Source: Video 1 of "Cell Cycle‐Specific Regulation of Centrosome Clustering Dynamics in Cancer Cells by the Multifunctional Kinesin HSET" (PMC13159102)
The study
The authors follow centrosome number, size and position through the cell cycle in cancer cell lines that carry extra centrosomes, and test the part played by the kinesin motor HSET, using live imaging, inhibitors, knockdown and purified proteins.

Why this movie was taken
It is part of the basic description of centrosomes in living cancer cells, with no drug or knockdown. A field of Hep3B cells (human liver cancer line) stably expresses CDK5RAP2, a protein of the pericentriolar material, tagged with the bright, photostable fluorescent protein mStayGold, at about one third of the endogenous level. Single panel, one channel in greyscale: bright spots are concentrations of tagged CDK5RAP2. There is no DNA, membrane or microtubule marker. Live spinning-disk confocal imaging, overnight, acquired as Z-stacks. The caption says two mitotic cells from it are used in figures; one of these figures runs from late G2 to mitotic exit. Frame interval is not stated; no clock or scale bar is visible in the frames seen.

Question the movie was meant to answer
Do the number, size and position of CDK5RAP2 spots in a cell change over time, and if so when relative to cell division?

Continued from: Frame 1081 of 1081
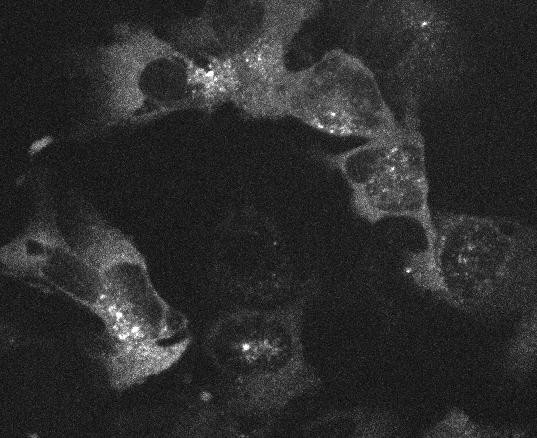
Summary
Hep3B cells organise microtubules from centrosomes whose PCM scaffold includes CDK5RAP2. Frame numbers are the only time scale. In interphase (frames 1–271), foci are small to moderate, and they approach, separate, appear and disappear beside the nucleus. From about frame 250 the left cell enlarges one focus, about seven-fold before envelope breakdown (about frame 340). Two small foci opposite become one pole, giving a spindle with about two-fold unequal poles. It enters anaphase at about frame 410, and its daughters reduce their foci to small puncta by frame 601. The right-hand cell, with two nuclei or one lobed nucleus, repeats this cycle. One focus swells into a multi-lobed mass by frame 715, the second catches up, the envelope opens at about frame 760, and a spindle with fairly equal poles forms. The spindle rotates and probably tilts while the cell rounds (frames 784–883). Anaphase and furrowing follow (about 883–901), so breakdown to anaphase takes about 125 frames against about 70 in the left cell. PCM then loosens and fragments (frames 925–970), and small foci remain to frame 1081. Regulated PCM assembly, probably PLK1-driven, and motor-based clustering would explain this. In other work, CDK5RAP2 forms PLK1-regulated scaffolds that recruit HSET (PMC12273628), and the two proteins together cluster extra centrosomes (PMC4802056). Neither was tested here.

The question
Yes, all three change, but the movie answers only partly. Size is clearest: the main foci grow before envelope breakdown (frames 250–340; about 640–757) and peak around it. They fall by roughly 40–50% by metaphase (by about 371; by 808), hold through early furrowing, and shrink to small puncta at exit (about 451–601; 925–1009). The left cell's small pole differs: it gains PCM after breakdown. The brightest foci saturate the display, so these changes are approximate and the peak is probably understated. Position changes at spindle formation and anaphase, but also in interphase (frames 136–271; 601–715); in the right-hand cell the foci slide over the nucleus just before it opens. Number tends to fall as poles form (two small foci become one near frame 361; lobes compact by frame 741) and rises in the right-hand lower daughter after division (frames 935–943). It also fluctuates in interphase. Counts are weak because of depth changes, Golgi-like signal, overlapping neighbours and no centriole marker. Only two divisions are seen.

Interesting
1. Sister cells inherit PCM differently. The left cell's poles differ about two-fold. The right-hand cell's are more equal, yet one daughter shows several foci and the other one patch (frame 943). Extra centrosomes may segregate unevenly, or PCM may fragment differently. The asymmetry is fairly secure, the cause is not. Test: image a centriole marker with CDK5RAP2, then use expansion microscopy on the same daughters.

2. CDK5RAP2 signal appears at the intercellular bridge after both divisions (about frames 427–523; 903–957), and faint paired clouds also lie between the daughters in another of the study's dividing cells without added HSET. It could mark midbody microtubules, Golgi twins, or both. Its recurrence is secure, its identity uncertain. Test: co-image tubulin, a Golgi marker and CEP55, and follow abscission after CDK5RAP2 depletion.

3. The right-hand lower daughter shows several dark compartments as its nucleus reforms (frame 943), later resembling separate or lobed nuclei (frames 1009–1081). This division was also the slower one. Chromosome missegregation after transient multipolarity is possible, though no multipolar spindle was seen; inherited nuclear lobing or vacuoles are alternatives. Confidence is low. Test: image histone H2B and lamin through division.

